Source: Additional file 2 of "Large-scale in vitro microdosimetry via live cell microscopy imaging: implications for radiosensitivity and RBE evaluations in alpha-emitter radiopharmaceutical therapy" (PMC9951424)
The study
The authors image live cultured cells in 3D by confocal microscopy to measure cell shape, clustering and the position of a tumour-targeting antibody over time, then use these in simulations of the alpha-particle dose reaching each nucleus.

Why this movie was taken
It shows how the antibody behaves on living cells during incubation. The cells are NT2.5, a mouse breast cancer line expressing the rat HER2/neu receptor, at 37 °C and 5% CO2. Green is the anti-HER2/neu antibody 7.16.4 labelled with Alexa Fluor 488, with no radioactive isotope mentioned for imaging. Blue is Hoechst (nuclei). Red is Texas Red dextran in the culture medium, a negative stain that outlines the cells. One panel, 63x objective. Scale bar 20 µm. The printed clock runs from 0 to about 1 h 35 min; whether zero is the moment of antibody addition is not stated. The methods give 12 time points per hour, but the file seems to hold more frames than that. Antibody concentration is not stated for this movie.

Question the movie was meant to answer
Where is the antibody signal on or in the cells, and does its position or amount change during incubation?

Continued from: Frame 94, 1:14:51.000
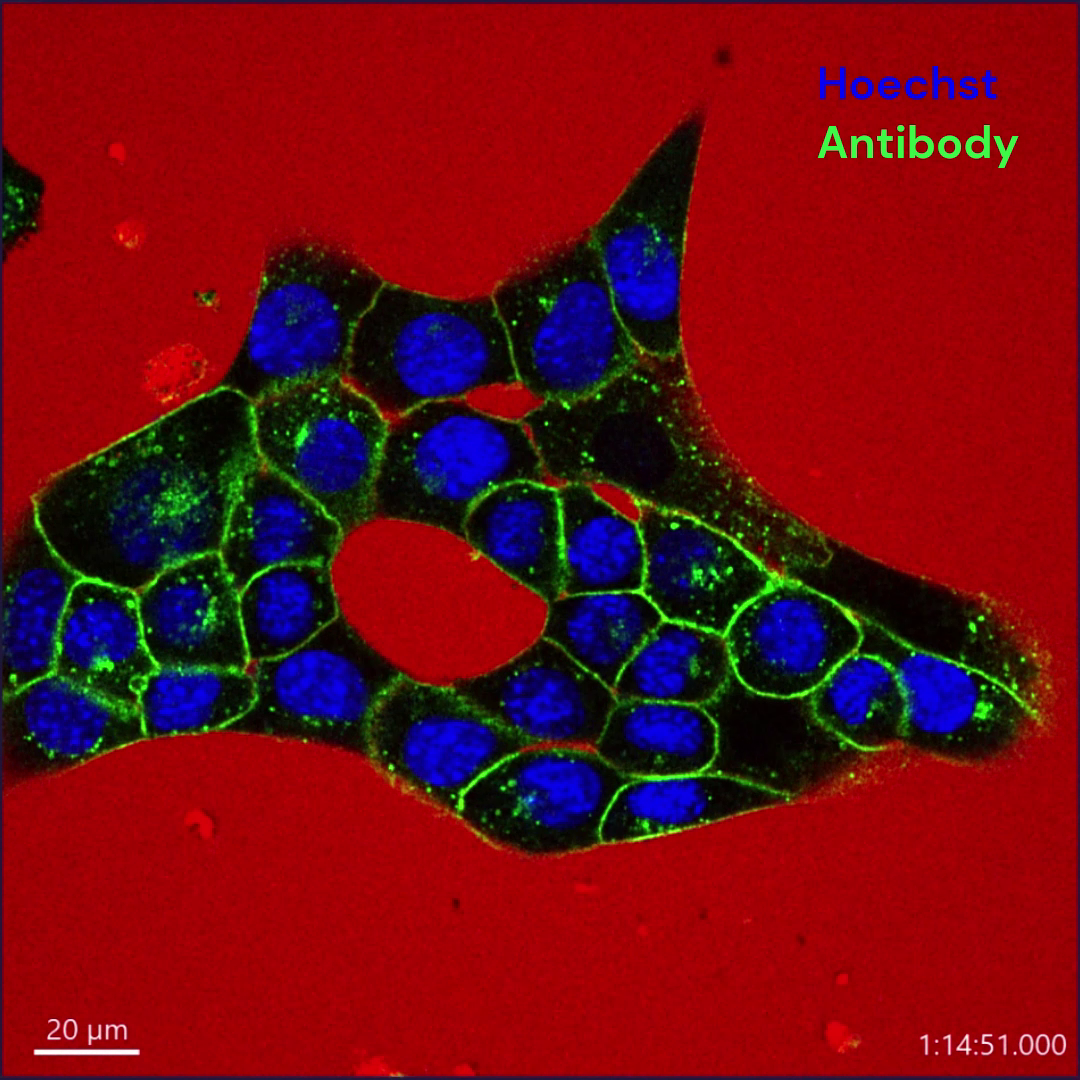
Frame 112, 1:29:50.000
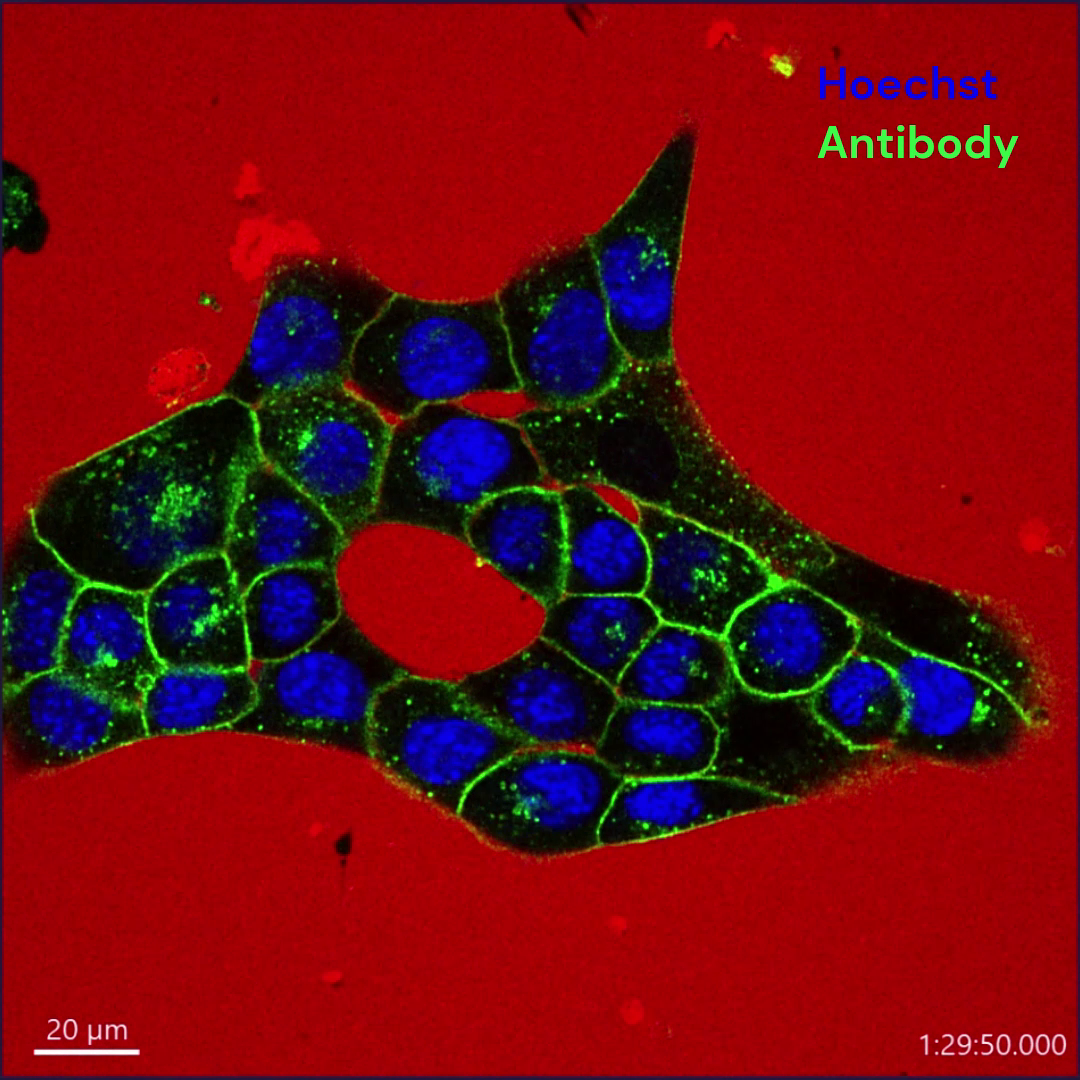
The cells hold a steady surface label while their internal pools still grow modestly beside the nuclei. In the small cell below the large left-hand cell, the perinuclear patch lengthens into a bright bar and enlarges by roughly half, with loose spots around it. The polygonal cell's perinuclear streak becomes a more compact patch, and the cell just right of the gap gains a cluster near or over its nucleus that roughly doubles in area. Uptake or inward delivery therefore probably continues, though slice position may contribute. Because contacts do not fade over the same fifteen minutes, continued binding or recycling could be replacing what moves in.

The lower-left junctional ring persists, making it a stable membrane structure rather than a passing ruffle. The central gap shrinks slightly and the uppermost cell's pointed extension shortens by about 2 µm, probably through cortical contraction, while dextran remains excluded.

For dosimetry, surface and perinuclear antibody coexist. Alpha particles typically cross several cells, so the labelled contacts could also irradiate neighbouring nuclei.

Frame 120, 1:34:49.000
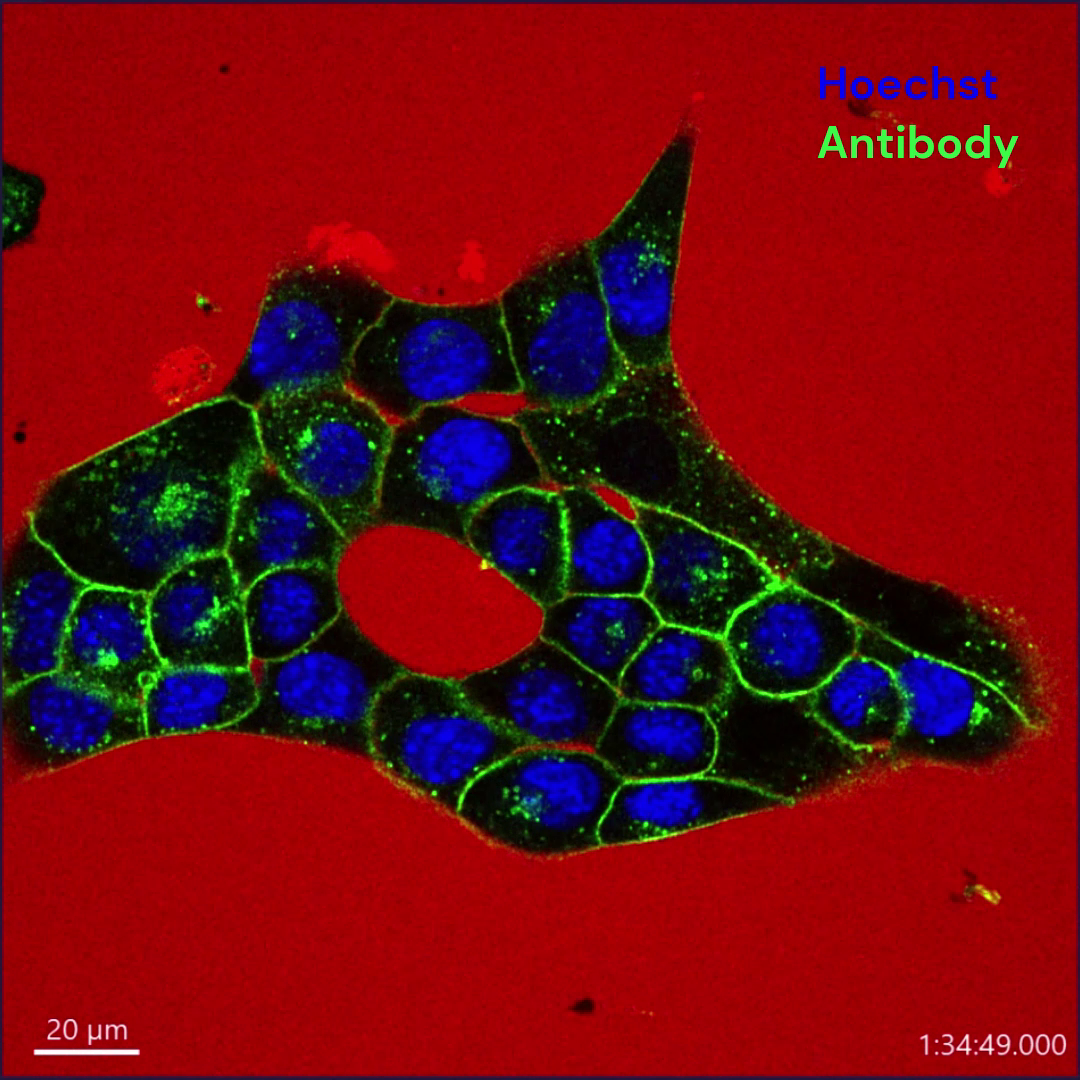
The cells keep shuffling internal antibody while its overall split between surface and interior barely changes over this last five-minute step. In the small cell below the large left-hand cell, the bright bar stays together against the nucleus as one dominant pool, with slight changes in the spots around it. The polygonal cell keeps its compact patch but shows a brighter spot on the opposite side of the nucleus. In the large cell, spots near the outer margin become fainter while the perinuclear patch persists. Inward transport could explain this, but one step cannot separate it from movement out of the slice.

Contacts and the lower-left ring remain labelled, and dextran stays excluded. Over about 95 minutes, then, antibody has not left the surface: contacts are clearly brighter than at clock zero, and uptake has added a perinuclear pool. Continued binding or recycling probably sustains that surface pool, but neither was measured, and no frame establishes antibody inside a nucleus.

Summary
NT2.5 cells display rat HER2/neu at their surface, bind antibody 7.16.4 there and carry part of it inward. At clock zero, antibody already outlines most cells and their cytoplasm is largely dark. A few cytoplasmic spots, probably endosomes, appear within 5 to 10 minutes. By about 25 minutes many cells contain spots, and several concentrate them beside the nucleus. From 35 to 60 minutes the spots become brighter and more clustered, fitting vesicle delivery and maturation along the endocytic pathway. From about 60 to 95 minutes, perinuclear pools persist and grow modestly. Surface label rises too: sampled contacts brighten by roughly 70% within 25 minutes, nearly double by 60, then level off. Uptake therefore adds an internal pool without emptying the surface; continued binding or recycling could sustain it. Other work disputes whether HER2 resists endocytosis or enters and recycles rapidly (PMC4194043). Cells differ: the polygonal cell fills with spots, whereas a well-outlined small cell right of the gap gains little, so surface label alone does not predict uptake. Meanwhile the gap and several clefts shrink and the pointed extension retracts by about 10 µm. The cells keep excluding dextran, so internalisation proceeds without obvious membrane rupture.

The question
The movie answers this largely for position and partly for amount. Antibody is mainly at the plasma membrane at 0:00, in both surface and cytoplasmic pools by 0:24:57, and more perinuclear at 0:49:54 and 1:14:51, with abundant contact signal still present at 1:34:49. Mean cytoplasmic signal roughly triples; over half of that gain comes by 25 minutes and most by 60. These are changes in one display-scaled slice, not amounts per cell: some contacts reach the display ceiling, typical nuclei lose about a quarter of their Hoechst signal while their outlines shrink by about 12%, so bleaching and a slow height change may contribute, and fluorescence also depends on endosomal pH. The compartments are unidentified. Signal overlapping nuclei, as in the large left-hand cell, does not establish nuclear entry. The unlabelled start of incubation is also missing.

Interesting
1. The dim-nucleus spread cell starts with weak Hoechst and loses nearly all of it by 1:34:49, a much larger relative loss than most nuclei show. Distinct chromatin foci at 0:00 and a persistent antibody-free area suggest that the slice passes through this nucleus. Export of Hoechst by transporters such as ABCG2 is known in other cells (PMC5113006) and could explain this, but poor loading, bleaching or display offset are alternatives. Confidence is low to moderate. Full z-stacks, a second nuclear marker and an ABCG2 inhibitor would test it.

2. The antibody-lined ring at the lower-left contact is one structure, faint at 0:00 and present throughout, about 3 µm wide, changing from round to teardrop and back. It could be an interlocking protrusion or a large vesicle; its dark interior argues against an open dextran-filled pocket. The persistence is clear, its identity uncertain. Rapid z-stacks with membrane and actin markers would help.

3. The central gap shrinks steadily after about 10 minutes, from roughly 1,400 to 810 µm² and from about 50 to 40 µm wide. Contractility or spreading could cause this, and receptor crosslinking might contribute. I am confident of the closure but not of its cause. Control antibody, monovalent Fab and myosin inhibition, with matched illumination, would separate these.

